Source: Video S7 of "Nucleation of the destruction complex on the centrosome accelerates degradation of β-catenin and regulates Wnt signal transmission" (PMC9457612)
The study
The authors use fluorescent tagging, simulations and light-controlled proteins in cultured human cells to ask how the proteins of the destruction complex, including the kinase GSK3β, are organised in the cell and whether this matters for β-catenin breakdown.

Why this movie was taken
It is a test of a light-controlled tool. Human 293T cells stably carry Opto-GSK3, human GSK3β fused to eGFP and to Cry2, a plant protein whose molecules oligomerise under blue light. The single grey channel is taken to be the eGFP of Opto-GSK3, so brightness reports where the fusion protein is. Live spinning-disk confocal imaging, one panel, described as a zoomed view. The printed clock counts seconds of "Light ON", from 0 to 108 s over 55 frames (about 2 s apart). A blue square at top right, absent in the first frame and present in the last, presumably marks blue light. The scale bar's length is not stated for the movie; the related figure uses 10 µm.

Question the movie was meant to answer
Does blue light change the distribution of Opto-GSK3 within the cells, and if so, where and how soon?

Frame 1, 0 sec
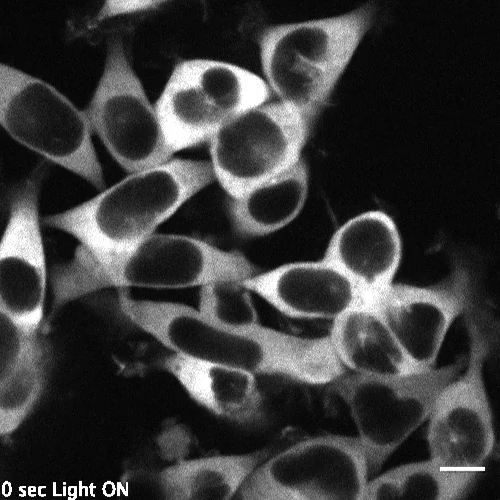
These human 293T cells carry GSK3β, the kinase that works with the scaffolds Axin and APC and the kinase CK1 in the β-catenin destruction complex. From other work, CK1 primes β-catenin and GSK3β extends the phosphorylation, marking it for ubiquitination and proteasomal breakdown; Wnt signalling blocks this. Here GSK3β is fused to eGFP and Cry2. Blue light excites Cry2's flavin and drives it to oligomerise, so the experiment asks whether light alone can gather a dispersed kinase into clusters.

At 0 s most Opto-GSK3 is dispersed: it fills the cytoplasm smoothly, out into the tapering processes, as expected if most molecules diffuse freely, though oligomers below the resolution limit would look the same. A little is already gathered: several cells show a faint compact spot beside the nucleus, in a nuclear cleft or within the nuclear outline, and in one cell weak streaks converge on such a spot, as microtubules would on a centrosome. This may be a pre-existing pool, or the first effect of the exposure, since light that excites eGFP also activates Cry2 and this frame is only the closest available to a dark state.

The nuclei hold much less kinase, probably because a fusion well over 100 kDa passes nuclear pores poorly by diffusion. Brighter patches within some nuclear outlines are probably cytoplasm in folds, above or below. Cytoplasmic brightness differs several-fold between neighbours, most likely reflecting expression level, which could matter because oligomerisation depends on concentration.

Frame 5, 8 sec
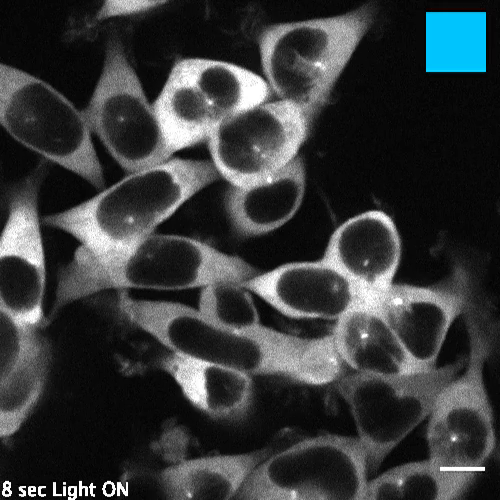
Within seconds of illumination, Opto-GSK3 gathers at one or two compact sites per cell, while most of it stays dispersed. Some spots brighten by 2 s, and by 8 s many cells have a distinct punctum, sometimes a close pair, beside the nucleus, in a nuclear cleft or within the nuclear outline. On average the sites stand out about twice as strongly from their surroundings as at 0 s, so light mainly strengthens places where a faint spot could already be seen in several cells.

If Cry2 self-association alone made the visible clusters, they should be scattered through the cytoplasm; in other work, plain cytosolic Cry2 photolyase domain often forms few visible clusters (PMC5482817), so the dispersed pool may hold only small oligomers. Growth at so few fixed places, with no scattered clusters seen merging, suggests that a structure already holding some GSK3β or its partners captures the oligomers by multivalent binding. Number and position fit the centrosome, probably lying above, below or in a fold of the nucleus where spots look nuclear, but no marker confirms this. Axin, a GSK3β scaffold, associates with γ-tubulin in other work (PMC3498349), so a partner there is plausible. Dim cells form puncta too, so high expression is not required. Cells without one may have the site out of focus.

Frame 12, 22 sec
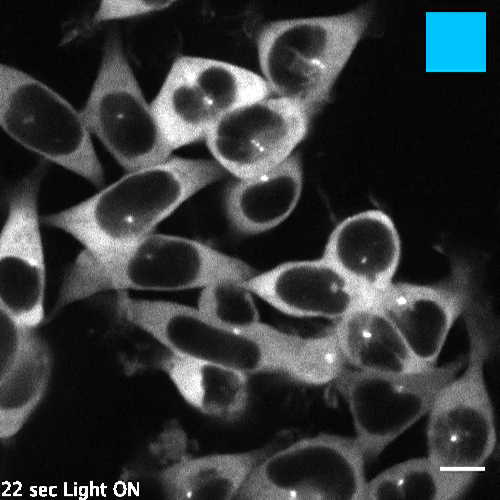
Opto-GSK3 keeps accumulating at the sites already marked rather than nucleating clusters across the cytoplasm. Many puncta are brighter and sharper by 22 s, while dim ones, such as that in the leftmost oval nuclear outline, change little. More cells now show a site: one appears faintly in the cleft of the heart-shaped nucleus, and a vague patch in a neighbouring elongated cell has become a compact punctum.

Some cells hold more than a pair: one cell's spots resolve by about 16 s into a short, nearly straight row of three that persists, and the cleft punctum of the top-right cell has a smaller, fainter companion. Paired or short-row puncta fit centrioles with surrounding pericentriolar material, but extra centrioles, satellites or small adjoining clusters could also explain a third spot.

The field has dimmed by roughly 12% since 0 s, yet the visible puncta hold only about 1% of the signal in this plane, so the loss is probably bleaching rather than depletion, and the captured fraction is small. Diffusion can supply a perinuclear site within seconds, and no puncta are seen travelling inward, which favours diffusion and capture, although transport of oligomers too small to see remains possible.

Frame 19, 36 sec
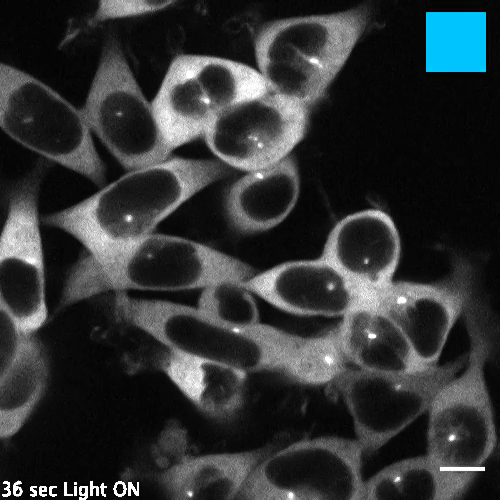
Opto-GSK3 recruitment has slowed toward a plateau: between 22 and 36 s the kinase stays at the same sites, most puncta change little in brightness, and the surrounding cytoplasm remains smooth, with no scattered clusters. Averaged over the sites, most of the rise came in the first 20 s or so. Probably most Cry2 is by now photoactivated and binding at each site is approaching balance with release, or the available binding positions are filling. Overall fluorescence has fallen by about 17% since 0 s, and the brightest puncta have reached the recording's maximum, so bleaching and clipping could hide slow further gain.

The sites behave as lasting bodies that can move. In the small cell below the row of three, the punctum slides along the nuclear rim while the nucleus barely shifts sideways, so it is not rigidly fixed to the nucleus. The row of three bends at its middle member as the lower spot moves away. In another cell, a vague patch near one end of the nuclear outline has become a compact spot, while the row of three has dimmed somewhat, especially its upper two members. Such opposite changes probably reflect small movements through the focal plane rather than local gain or loss of kinase.

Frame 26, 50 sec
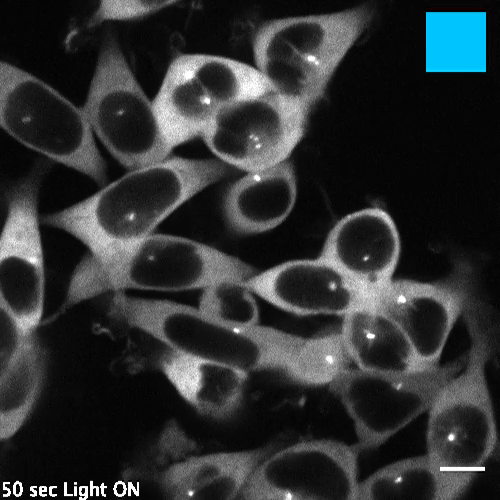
Opto-GSK3 stays concentrated at the same perinuclear sites, with little average gain and no clusters forming elsewhere in the cytoplasm, so the plateau broadly holds to 50 s. Continued light is therefore not pushing the dispersed kinase into bulk clustering. This suggests that docking capacity at each site, or a balance of binding and release, limits the visible pool, although bleaching could still mask slow gain. The faint site in the leftmost oval nuclear outline does brighten and looks drawn out into a doublet, through slower recruitment or by coming into focus.

The three neighbouring spots are as distinct again as before, the upper two separate from the lower one, though they now form a bent line rather than a straight row. Because all three regained brightness, their dimming by 36 s was probably a focus change, and they are persistent neighbouring structures rather than droplets that fuse. At the top-right cell's nuclear cleft, the smaller companion, faint at 22 s, is now bright and separate, compatible with a centriole pair, though not proof of one.

In the small rounded cell below the three spots, the punctum and nucleus now shift together by similar amounts, which nucleus-linked anchorage or movement of the whole cell would explain.

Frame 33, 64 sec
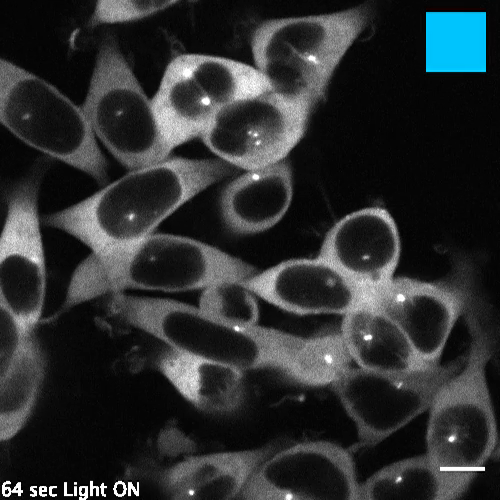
Opto-GSK3 stays near its plateau through 64 s: the kinase keeps to the same one-to-three perinuclear sites, the cytoplasm remains smooth, and no new clusters appear. Another 14 s of light recruits little visible extra kinase, as expected if docking positions are nearly full or if binding now balances release; the plateau alone cannot tell these apart. Slow gain masked by bleaching is still possible.

The three spots stay separate without fusing, and one bright punctum in the crowded group at right takes on a two-lobed outline, compatible with a centriole pair, although it is too bright in the recording for the lobes to be resolved inside it. In the elongated cell beside that group, the punctum near the end of the nucleus has blurred back into a vague patch, and the top-right cell's companion spot is dimmer but still present. With neighbours steady, drift out of focus is likelier than release.

The small rounded cell's nucleus moves several times farther than its punctum in this interval, so any tether between them must be loose, or the nucleus is also rotating.

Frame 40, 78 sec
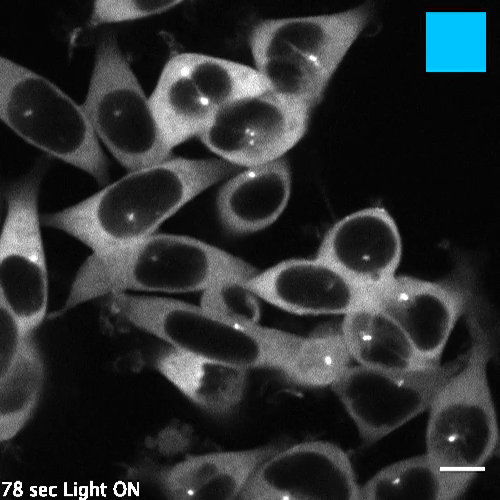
Opto-GSK3 remains at its plateau. The kinase stays at its established perinuclear sites, the cytoplasm is still smooth, and 14 s more light adds no widespread gain or scattered clusters. That again favours a limited number of docking positions, or balanced binding and release, over continuing growth, with bleaching still able to hide slow gain.

The sites move as lasting structures. The three neighbouring spots, by now more a small triangle than a row, shift slightly within their nuclear outline yet stay separate, and the two-lobed punctum in the crowded group also persists. In the small rounded cell, the punctum and nucleus now shift the same way, the punctum somewhat farther, so movement of the whole cell could explain most of this and it is weak evidence for a nuclear tether.

The patch near the end of the elongated cell's nucleus fades further, while one beside the far-left cell's nucleus becomes clearer. These opposite changes probably reflect sites crossing the focal plane. Late in this interval, a thin, spread process in the left-central group begins to draw in slightly, with no cluster forming in it.

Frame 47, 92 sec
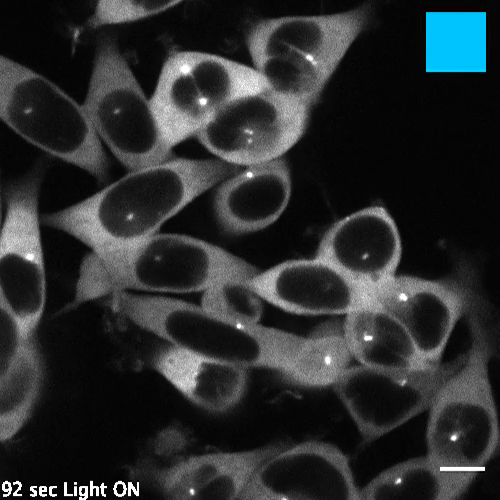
Opto-GSK3 remains at its plateau through 92 s: it keeps to its established perinuclear sites, and the cytoplasm stays smooth with no scattered clusters. In other work, small Cry2 aggregates dissolve within about 10 min in the dark while large ones can last an hour or more (PMC5601944), so continuous light cannot show whether the captured kinase is locked in place or still exchanging; bleaching spots or turning the light off would.

The triangle of three spots changes shape slightly as its upper two members draw closer, yet they neither fuse nor scatter. This fits separate bodies held in one neighbourhood. In the bright cell with two nuclei or nuclear lobes, a site at each end of the cleft persists, the upper one more diffuse. Two separated centrosomes could explain this, as could one centrosome and another Opto-GSK3 assembly.

The elongated cell's patch has nearly vanished, while the far-left cell's punctum stays clear, again probably from sites moving relative to the focal plane. The spread process in the left-central group keeps drawing in, so its edge is retracting while the kinase inside stays diffuse.

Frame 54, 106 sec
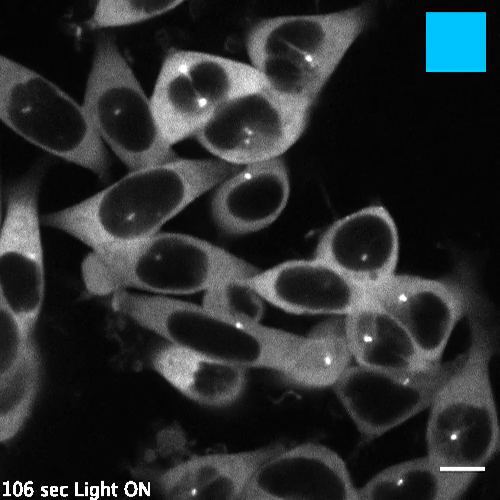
Opto-GSK3 stays at its plateau to the end of this interval. The perinuclear sites persist without widespread brightening, and the cytoplasm remains smooth. The triangle of three spots keeps its members separate, while the far-left cell's punctum fades again, most likely by leaving the focal plane.

The retraction in the left-central group speeds up: the spread process, already narrowing, pulls in about twice as fast as before and rounds into a lobe, leaving a thin thread behind for a time. Actomyosin contraction or loss of adhesion could cause this, and the thread resembles a retraction fibre. The kinase inside stays diffuse, so this reshaping triggers no visible clustering.

Several puncta lie at the ends of nuclear clefts, and in the lower-right cell faint streaks converge on one, as they did at 0 s. Microtubules from a centrosome can indent the nucleus, so this pattern supports a centrosomal site. Confirming it needs a centrosome marker, and a Cry2-eGFP control would test whether GSK3β directs the recruitment.

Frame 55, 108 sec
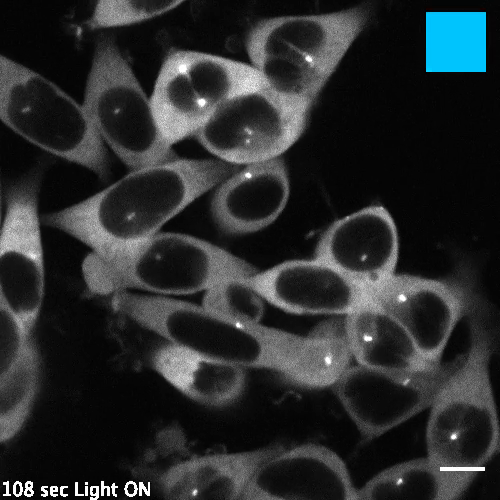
Opto-GSK3 does not visibly redistribute in these last 2 s: the kinase keeps its perinuclear puncta, including the triangle of three, and the cytoplasm stays smooth.

Over the whole movie, blue light drives local enrichment at a few sites, several of them already faintly marked, mostly within about 20 s, followed by a plateau, while most of the kinase stays dispersed. The field has lost about 30% of its signal since 0 s, far more than the roughly 1% seen in the puncta, so bleaching is the likely cause. Allowing for it, the sites probably went on gaining slowly until about a minute. This pattern fits nucleation or capture by an existing structure, probably the centrosome, better than Cry2 clustering at random, and the plateau fits a balance of binding and release as well as filled docking sites.

Packing GSK3β beside its scaffolds and β-catenin could speed phosphorylation, but this movie shows neither those partners nor β-catenin, so it establishes where the kinase gathers and how soon, not whether breakdown changes.

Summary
Opto-GSK3 links the destruction-complex kinase GSK3β to Cry2, whose oligomerisation under blue light gives each cluster many binding contacts. At 0 s the kinase is dispersed through the cytoplasm and sparser in nuclei, with faint marks at several future sites. Distinct puncta are present in many cells by 8 s and are brighter and more widespread by 22 s, usually one to three per cell, beside the nucleus, in a nuclear cleft or over the nuclear outline. Most then change little to 108 s, while most of the kinase stays diffuse and no scattered clusters appear. Oligomers are probably captured by, or nucleate on, an existing structure, most likely the centrosome, until binding balances release or sites fill. The field loses about 30% of its signal by 108 s, probably mainly from bleaching, since the puncta hold only about 1% of it. Allowing for this, the sites probably gain slowly until about a minute, but the brightest are clipped, so the size of that gain is uncertain. Some spots appear or fade singly, probably by crossing the focal plane.

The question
Yes: under blue light, Opto-GSK3 becomes enriched at a few perinuclear sites within seconds, mostly in the first 20 s or so. Comparing 0 s with 8 and 22 s shows the change; 64, 92 and 108 s show that it persists without general cytoplasmic clustering. The movie answers whether and how soon clearly, but where only partly: position and number, several doublet-shaped puncta and one site with converging streaks suggest centrosomes, yet no marker identifies them and one plane cannot separate a site inside a nucleus from one above it. Causation by light also lacks a dark or Cry2-eGFP control, and the first exposure may already activate Cry2. Effects on β-catenin are not tested.

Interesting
1. One cell holds three separate spots that bend from a nearly straight row at 22 s into a triangle by about 78 s without fusing. A G1 cell has two centrioles carrying pericentriolar material (PMC9597181), so a third spot needs a duplicated or extra centriole, or a satellite. I am confident they are distinct, unsure what they are. Centrin and PCM1 labelling with z-stacks would tell.

2. In the bright cell with two nuclear lobes, a second site opposite the first is a vague patch at 22 s but distinct by 64–108 s. The cytoplasm there starts near the recording's maximum, so the site may have been hidden early and revealed by fading. It could instead be a late-recruiting second centrosome, another kinase assembly, or a site entering focus. Confidence is low; unsaturated volumetric imaging with a γ-tubulin marker would separate these.

3. A spread process in the left-central group starts to draw in at about 70 s, speeds up after 92 s and is a rounded lobe by 108 s. The retraction is clear, its cause is not: it could be ordinary motility, phototoxicity or a kinase effect, since GSK3β regulates microtubules and adhesion in other work. Compare retraction rates in dark, Cry2-eGFP and kinase-dead Opto-GSK3 cells, using a far-red membrane dye.

